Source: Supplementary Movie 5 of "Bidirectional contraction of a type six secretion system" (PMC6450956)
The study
The T6SS is a phage tail-like apparatus in the bacterial cytoplasm, with an inner tube enclosed by a sheath of TssB/TssC. The authors study the behaviour of the EAEC T6SS-1 by live fluorescence imaging of tagged sheath protein and by electron cryotomography.

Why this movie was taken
It shows a typical field of live EAEC cells carrying a mutation in the sheath gene tssB1, modelled on one made earlier in Vibrio cholerae. The same type of mutant was used for cryotomography. The sheath protein TssB1 is fused to sfGFP; it is the only label, shown in grey (brighter means more labelled sheath protein), and unassembled protein also gives a cytoplasmic signal. For TssB1-sfGFP imaging, cells were placed on an agar pad and viewed by spinning disk confocal microscopy. Single panel. The printed clock, read as min:s, runs from 00:00 to 13:09; with 264 frames this fits one frame every 3 s. Scale bar 2 µm.

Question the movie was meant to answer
How do the labelled sheath structures behave over time in cells with this sheath mutation?

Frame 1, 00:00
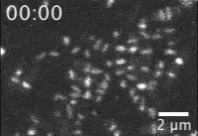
Each EAEC cell here builds T6SS-1, a contractile injection machine. A membrane complex anchors a baseplate, from which an Hcp tube grows into the cytoplasm, wrapped in a helical TssB/TssC sheath. From other work, an extended sheath normally contracts within milliseconds and drives the tube and its spike out of the cell; the ATPase ClpV then dismantles the contracted sheath, returning subunits for another round. In V. cholerae, lengthening the linker that joins neighbouring sheath subunits gave sheaths that assemble but do not contract. The movie asks whether the corresponding tssB1 mutation makes EAEC sheaths similarly static, or whether they still grow, shorten and disappear.

At the start, the mutant TssB1 clearly still assembles: TssB1-sfGFP is concentrated in dozens of compact foci and short rods, many roughly 0.5–0.8 µm long, about what a sheath spanning a bacterium's width would measure. Cytoplasmic signal is weak between them, so much of the labelled protein is probably already polymerised. The brightest foci may be clustered sheaths, or sheaths viewed nearly end-on; cell outlines are not visible, so sheaths cannot be assigned to individual cells with confidence. One frame cannot distinguish extended from contracted sheaths, nor stable from cycling ones; that depends on what each does next.

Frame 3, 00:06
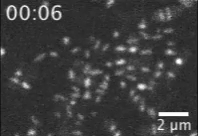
The sheaths hold still over these six seconds: essentially every TssB1-sfGFP rod and focus keeps its place and orientation, and none clearly appears, vanishes or collapses to a short bright remnant. A contraction would finish within one 3 s interval and, from other T6SS work, leave a sheath about half as long, so no resolvable rod appears to have fired. In the pair of rods at the edge of the cluster, one looks slightly longer and its neighbour slightly shorter, but a small tilt or focus change could explain both at this resolution.

Many sheaths are modestly dimmer while keeping their shapes, and the cytoplasmic signal does not visibly rise, so bleaching or slight defocus is likelier than subunit release. This fits a non-contractile lattice but does not establish one: ClpV-driven disassembly typically takes tens of seconds, and an unfired or already contracted sheath could also sit unchanged this long.

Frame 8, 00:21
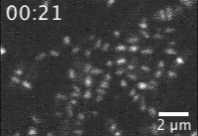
The mutant sheaths remain assembled and in place for another 15 s. Almost every TssB1-sfGFP rod and focus keeps its length, angle and neighbours, and the tiny displacement is a jitter of under 0.05 µm shared by the whole field, so it is stage or pad movement rather than sheaths moving inside cells. No resolvable rod collapses to a shorter, brighter remnant, and no new sheath clearly grows. Wild-type sheaths in other T6SS work extend over tens of seconds, so a rod caught mid-growth should have begun to lengthen visibly by now.

The faint, elongated sheath at the edge of the cluster loses about a fifth of its signal, but so do its neighbour and most other rods, each by roughly 15 to 20%. ClpV would clear sheaths one at a time, so dimming this even points to bleaching or a small focus change rather than subunit loss. The length difference noted earlier in this pair did not continue as growth, which favours tilt or focus. Stability is gaining support, but slow turnover is not yet excluded.

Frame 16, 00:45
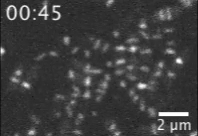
The mutant sheaths stay assembled for another 24 s, and the one candidate for turnover weakens. The faint, elongated sheath at the edge of the cluster is still there as a thin rod of similar length and angle. Its TssB1-sfGFP signal blurs and sharpens rather than steadily falling, so the fading I noted earlier was probably focus or noise, not subunit loss. The thin rod beside a focus within the cluster looks crisper now, but this change is no larger than its frame-to-frame flicker, so I would not call it growth.

Across dozens of sheaths, none resolvably shortens or disappears over 45 s. ClpV usually clears contracted sheaths within about this time, so a field of spent sheaths awaiting disassembly is becoming less likely. Stable, extended sheaths fit better. However, in other EAEC work TagA holds fully extended wild-type sheaths at the opposite membrane before firing, so waiting alone does not yet prove that the mutant cannot contract.

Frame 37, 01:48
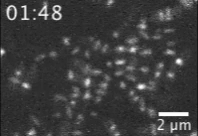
The mutant sheaths remain assembled for another minute, and turnover is absent at both ends. Nearly every TssB1-sfGFP rod and focus can be matched to its earlier self, with no convincing firing or clearance, and no new sheath clearly grows. Without disassembly, few subunits would return to the cytoplasm, so free TssB1 may be limiting. It is not exhausted, because a weak diffuse signal still fills the cell bodies between sheaths. That signal has risen slightly since the start, but also in a cell with no visible sheath, so a focus shift explains it better than subunit release.

The elongated sheath at the cluster edge now looks shorter and softer, but it was full length 12 s earlier and its neighbour blurs with it, so defocus is likelier than shortening. The thin rod beside a focus within the cluster also looks shorter amid haze; its signal has fluctuated throughout, so subunit loss cannot be claimed yet.

Nearly two minutes of persistence makes spent sheaths with normal ClpV clearance unlikely, and favours stable, extended sheaths. TagA-held sheaths would look similar one by one, but in the paper's wild-type field roughly a third or more of sheath positions are empty after two minutes, so a whole field staying unfired fits a contraction defect better.

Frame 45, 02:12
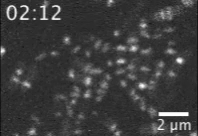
The mutant sheaths did not visibly turn over in these 24 s, and the two that seemed to shorten have not. The elongated sheath at the cluster edge is again a thin rod of its earlier length and angle, and the rod beside a focus within the cluster is distinct again. ClpV-driven loss would not reverse within seconds along the same axis, so both changes were defocus. The focus that sharpened in the isolated group of three was already in place, so it is not a new assembly.

The rods also keep their orientation, sharing only the field's slight drift. A free rod this short would probably jiggle or rotate in the cytoplasm over two minutes, so these sheaths are probably still held, by the baseplate and membrane complex at one end and perhaps by contact with the opposite membrane at the other. That suits extended sheaths that never fired, though crowding could also hold them still.

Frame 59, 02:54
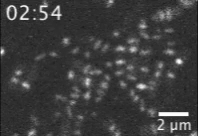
The mutant sheaths persist without visible turnover for another 42 s. Nearly every TssB1-sfGFP rod and focus keeps its neighbours and angle apart from the shared drift, and none resolvably fires, clears or newly assembles. The elongated sheath at the cluster edge and the rod beside a focus within the cluster are both still there, which supports reading their earlier changes as defocus.

One of the brightest foci now looks like a short rod, but it took that shape within seconds and did not keep lengthening. A slight tilt or focus change explains this better than slow subunit addition.

Structural work on other T6SSs suggests why such sheaths could last: the TssC segment that ClpV grips is buried in the extended lattice and exposed by contraction. If these sheaths are extended, ClpV probably cannot take hold, so failure to contract would also block recycling. The movie shows persistence, not ClpV, so defective ClpV recognition of contracted sheaths remains possible.

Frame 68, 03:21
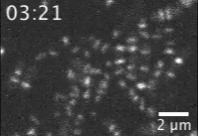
The mutant sheaths again show no turnover over 27 s: nearly every TssB1-sfGFP rod and focus keeps its place and angle, with no resolvable firing, clearance or new growth. The elongated sheath at the cluster edge looks beaded now, but it did so briefly once before and then became continuous again. With so few photons from a thin sheath, noise explains this better than breakage or subunit loss.

The fixed layout itself is informative. In the densest part of the cluster, several rods lie roughly parallel, like rungs, in rows that could each be one bacterium with sheaths built across its width. Such rungs are not peculiar to the mutant: the paper's wild-type EAEC field is also crowded with parallel sheaths, nearly as many for a given cell area, and T6SSs anchored by TagA can keep up to six sheaths in one cell [PMC7896307]. In V. cholerae, a non-contracting sheath mutant had about as many sheaths per cell as wild type [PMC5797969]. The mutation therefore seems to preserve a normal layout and freeze it, rather than pile up many extra sheaths. A modest excess cannot be judged without counts per cell.

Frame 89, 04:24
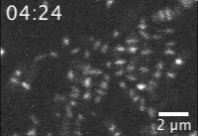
The mutant sheaths show no turnover over another 63 s. Nearly every TssB1-sfGFP rod and focus still matches its earlier self, and the small displacement is shared across the field. A minute alone is a weak test of any one sheath, since TagA can hold an extended EAEC sheath for up to 10 min [PMC7896307]. The field as a whole is a stronger one: in the paper's wild-type field about a fifth to a quarter of sheath positions empty within a minute, whereas here none clearly does. The elongated sheath at the cluster edge is continuous again along the same line, so its beading was noise rather than breakage. It now almost meets its neighbour, but both hold their length within flicker, so I would not call this growth or fusion.

A faint diffuse signal persists between this pair and the isolated group of three. It is about the size of one bacterium, roughly 2 µm long and 0.8 µm wide, so it is probably unassembled TssB1 filling a cell, though sheaths out of focus could add to it. If so, the lack of new sheaths there means that subunit shortage may not be the only limit; missing or occupied baseplates or membrane complexes could be another.

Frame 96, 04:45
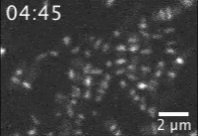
The mutant sheaths again show no turnover over 21 s. Nearly every TssB1-sfGFP rod and focus keeps its place, length and angle apart from the shared drift, and none resolvably fires, clears or newly assembles. The elongated sheath at the cluster edge and its neighbour remain two separate rods, which supports reading their near-contact as flicker rather than growth. The rod beside a focus within the cluster sharpens without lengthening.

The sheaths' lengths add a clue. Many clear rods are well under 1 µm and lie at similar lengths, as expected if each grew until it reached the opposite side of its cell. In other EAEC work TagA stops sheath growth there, so the mutation probably leaves assembly and its stopping point intact while blocking the later step, contraction. Running out of subunits could also halt growth, but would more likely leave a wider spread of lengths. Tilt and the resolution limit blur this comparison, so it remains an inference.

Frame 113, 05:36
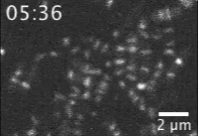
The mutant sheaths show no turnover over another 51 s. Nearly every TssB1-sfGFP rod and focus keeps its place and angle apart from the shared jitter, with no resolvable firing, clearance or new assembly. The elongated sheath at the cluster edge briefly looks shorter and broader, then returns as a thin rod along the same line, so this was again focus or noise. The haze between it and the isolated group of three persists without condensing into a new sheath.

This long stillness raises one alternative: cells short of energy. ClpV needs ATP to dismantle contracted sheaths, so starved cells could also retain them. Contraction itself is different: in other contractile systems, it is driven by energy stored in the extended sheath. Low ATP would therefore not directly stop an already built sheath from firing. In the paper's wild-type field, filmed at the same frame interval, sheaths keep appearing and disappearing, so T6SS imaging of this kind does not by itself halt the cycle. A lattice that cannot contract still fits best, although the state of these particular cells is not reported.

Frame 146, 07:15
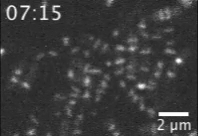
The mutant sheaths show no turnover over another 99 s, the longest gap yet: nearly every TssB1-sfGFP rod and focus keeps its place and angle, and none resolvably fires, clears or newly assembles. The elongated sheath at the cluster edge ends looking shorter, but it was full length 15 s earlier, so this is its usual flicker. The focus just above it now looks double, perhaps two sheaths lying close together, but its shape has varied throughout and this is not a new assembly.

The spacing between sheaths bears on the energy caveat. Cells doubling every 30 min would lengthen by about 4% in this time and carry their sheaths apart, yet the spacing across the cluster changes by no more than about 0.1%. These cells are therefore barely growing, and low energy remains possible. Slow growth does not by itself stop the cycle, however: in the paper's wild-type field three measurable clusters change length by only about 4% or less in 10 min, while their sheaths turn over. A lattice that cannot contract fits best.

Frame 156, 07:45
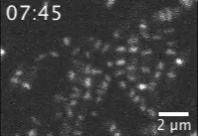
The mutant sheaths show no turnover over another 30 s: nearly every TssB1-sfGFP rod and focus keeps its place and angle, and none resolvably fires, clears or newly assembles. The elongated sheath at the cluster edge is a full-length thin rod again, so its last apparent shortening was not subunit loss. The focus above it, which I suggested might be two sheaths, is compact again, so its double look was probably noise. The rod beside a focus within the cluster ends fainter, but it was distinct 6 s earlier, within its usual flicker.

One more explanation for the stillness is the label itself, since sfGFP on every subunit could hinder contraction or ClpV access. In other EAEC work, however, wild-type sheaths with TssB-sfGFP extend, contract and disassemble, so the tag alone is unlikely to be the cause. The tag and mutation could still act together; this movie cannot separate them.

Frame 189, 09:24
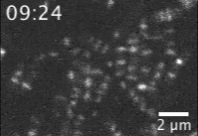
The mutant sheaths show no turnover over another 99 s: nearly every TssB1-sfGFP rod and focus keeps its place and angle, and none resolvably fires, clears or newly assembles. The two thin rods near the cluster's upper edge now look joined into one line, but they appeared separate 18 s earlier, so fusion or growth is unlikely.

Many sheaths are modestly dimmer, and the elongated one at the cluster edge looks faint and patchy in this last frame. ClpV would probably clear individual sheaths at different times, each within about a minute, and return subunits to the cytoplasm. Here the dimming is gradual and widely shared, without a visible cytoplasmic rise, so bleaching, with some focus change, fits better. The elongated sheath fades in step with its neighbour and other rods and keeps its length of about 0.7 µm, so its faintness gives no sign of subunit loss.

The focus above it briefly looks double again. It is one compact spot through most of the interval, so this is again likelier noise than two resolved sheaths.

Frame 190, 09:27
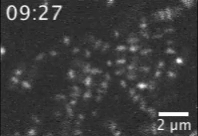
The mutant sheaths did not fire, clear or newly assemble in these 3 s; nearly every TssB1-sfGFP rod and focus keeps its place and angle apart from a small shift shared by the whole field. The elongated sheath at the cluster edge, faint and patchy a moment ago, is again a continuous short rod on the same line. ClpV-driven loss would not reverse this fast, so its patchiness was mostly noise or focus. The two thin rods near the cluster's upper edge are separate again, so they had not fused.

The elongated sheath's neighbour now looks shorter and rounder, about 0.45 µm against its usual 0.5 µm. Contraction can finish within one frame, so this deserves a check, but contraction should pack the same label into a rod about half as long, thicker and brighter, and this one is no brighter and only slightly shorter. Flicker is likelier; a return to its earlier length would rule out firing, since a contracted sheath does not re-extend.

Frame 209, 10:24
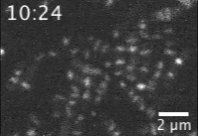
The mutant sheaths show no turnover over another 57 s, and the one candidate for firing is resolved. The elongated sheath's neighbour, which had looked short and round, was a rod of its earlier length again 3 s later and stayed elongated for most of the interval. A contracted sheath is locked in a lower-energy state and does not re-extend, so this sheath had not fired. The elongated sheath itself remains a thin, full-length rod on the same line, though faint.

Elsewhere, nearly every TssB1-sfGFP rod and focus keeps its place and angle, with no resolvable clearance or new assembly. Contraction is irreversible, so missed firings should have accumulated as shortened or vanished rods. After more than ten minutes, dozens of sheaths show none, so any firing must be very rare. In the paper's wild-type field, where TagA can also hold sheaths extended, more than half of the sheath positions have emptied by five minutes and only about 20 to 35% are still occupied after nine and a half, some of them by chance. These sheaths therefore outlast the normal wait for a trigger, which fits a lattice that cannot contract.

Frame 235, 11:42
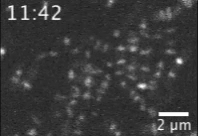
The mutant sheaths show no turnover over another 78 s. Nearly every TssB1-sfGFP rod and focus keeps its place and angle apart from the shared jitter, and none resolvably fires, clears or newly assembles. A wild-type EAEC sheath can also wait minutes before firing, so this interval says little about any single sheath, but wild-type sheaths do not all wait together, and here none has left since the start. The elongated sheath at the cluster edge is still a thin rod on its old line beside its neighbour, which again argues against slow subunit loss. One focus in the isolated group of three ends dimmer, but it has dimmed and brightened within this interval, as noise or focus would produce.

The broad bar within the cluster now looks like a focus with a thin tail. It is about 1.2 µm long, more than a cell width and about twice the typical sheath, so it is probably two or more sheaths lying close together whose relative brightness flickers, rather than one sheath shortening.

The persistent haze near the isolated group still forms no sheath. If it is free TssB1, new assembly there is probably limited by something other than this subunit, though out-of-focus sheaths remain possible.

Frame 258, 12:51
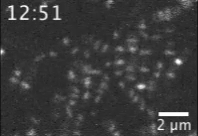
The mutant sheaths show no turnover over another 69 s: nearly every TssB1-sfGFP rod and focus keeps its place and angle apart from the shared drift, and none resolvably fires, clears or newly assembles. The elongated sheath at the cluster edge and its neighbour persist as two rods. The dimmed focus in the isolated group of three is distinct again, so it was not losing subunits.

The thin tail on the broad bar within the cluster is now clearer, about 0.6–0.7 µm long. That is a plausible length for one sheath spanning a cell, which supports reading the bar as several neighbouring sheaths. The haze near the isolated group looks fainter, but no sheath forms from it, so bleaching or focus is likelier than subunits being used up.

Nearly thirteen minutes of persistence best fits assembly without contraction or recycling. The movie cannot show the lattice itself; cryotomography of this type of mutant could test whether these long-lived sheaths are extended.

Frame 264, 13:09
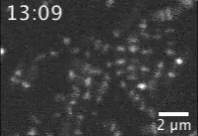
The mutant sheaths end the movie as they began, assembled and not turning over: in these last 18 s nearly every TssB1-sfGFP rod and focus keeps its place and angle, and none resolvably fires, clears or newly assembles. The elongated sheath at the cluster edge remains a thin rod beside its neighbour. A short sheath just inside that edge looks a little blurrier, but its signal stays within its usual flicker, so there is no sign of subunit loss. The haze near the isolated group is visible again, so its recent fading was probably focus or noise rather than bleaching.

Over 13 min, then, the movie answers its question: these sheaths are static. About 50 sheaths that can be followed from start to end are all still in place, typically at about two thirds of their first brightness. In the paper's wild-type field, with the same tag, most sheaths are replaced within 10 min, so neither the tag alone nor the normal wait before firing explains this. The mutation leaves assembly possible but probably blocks contraction, and with it ClpV recycling, so subunits stay locked in finished sheaths. The fluorescence cannot prove that the sheaths are extended, nor exclude a contribution from the state of these cells.

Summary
EAEC builds T6SS-1 by growing an Hcp tube wrapped in a TssB/TssC sheath from a membrane-anchored baseplate. From other work, the sheath can wait extended for minutes, held by TagA, then contracts within milliseconds to drive the tube out, and ClpV dismantles the contracted sheath for reuse. Here the tssB1 mutant still assembled sheaths: dozens of TssB1-sfGFP rods and foci were already present at 00:00. Nearly all kept their place, length and angle through 02:12, 04:45, 09:27 and 13:09, and none convincingly fired, cleared or newly assembled. Apparent changes reversed: the elongated sheath at the cluster edge repeatedly blurred and returned at about 0.7 µm, and its neighbour, slightly short and round at 09:27, was a rod again 3 s later, which a contracted sheath could not become. The sheaths dimmed gradually and together, typically by about a third, without any lasting cytoplasmic rise, as bleaching with some focus change would cause. The mutation therefore probably stops the cycle after assembly: without contraction ClpV gains no grip, and subunits stay locked in finished sheaths.

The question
The labelled sheaths are static: they persist for 13 min without resolvable extension, contraction or disassembly. The movie answers this clearly for resolvable rods. About 50 sheaths followed from start to end are all still in place. In the paper's wild-type field (Supplementary Movie 1, same tag and frame interval), more than half of the sheath positions empty within 5 min and most sheaths are replaced within 10 min. Small changes in compact foci or the faintest sheaths could be missed. The movie only partly answers why. Extended sheaths that cannot contract fit best, as in V. cholerae, where none of 204 sheaths with a three-residue longer linker contracted in 5 min, against about half of wild-type ones [PMC5797969]. Fluorescence does not show the lattice, however. TagA-held waiting and the tag alone are unlikely, since wild-type sheaths share both and still turn over. The cells barely grew, but neither did three measured wild-type clusters. Failed ClpV recognition of contracted sheaths, or poor physiology of these particular cells, is not fully excluded.

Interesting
Several sheaths lie parallel, like rungs, in rows that may each be one cell. The wild-type field shows the same rungs at nearly the same density, so the mutation seems to freeze a normal layout more than it piles up sheaths. I am moderately confident, since a small excess would be hidden without cell outlines; a membrane dye and sheath counts per cell, beside wild type, would test it.

Many clear rods have similar lengths, about 0.5–0.75 µm, and the wild-type field has a similar median. Growth may stop at the opposite membrane, with TagA, rather than when subunits run out. My confidence is moderate, because tilt and resolution blur lengths. Deleting tagA in this mutant should give longer or bent sheaths if so; cryotomography could show both ends.

Faint haze beside the isolated group of three has the size of a bacterium but never forms a sheath. It is probably free TssB1 in a cell, in which case missing or occupied baseplates or membrane complexes, or low energy, may limit assembly. My confidence is low to moderate, as out-of-focus sheaths could add to it; wild-type cells with diffuse label and few sheaths occur too. Z-stacks and photobleaching recovery would separate these, and labelling TssK or TssJLM could show whether unoccupied complexes remain.

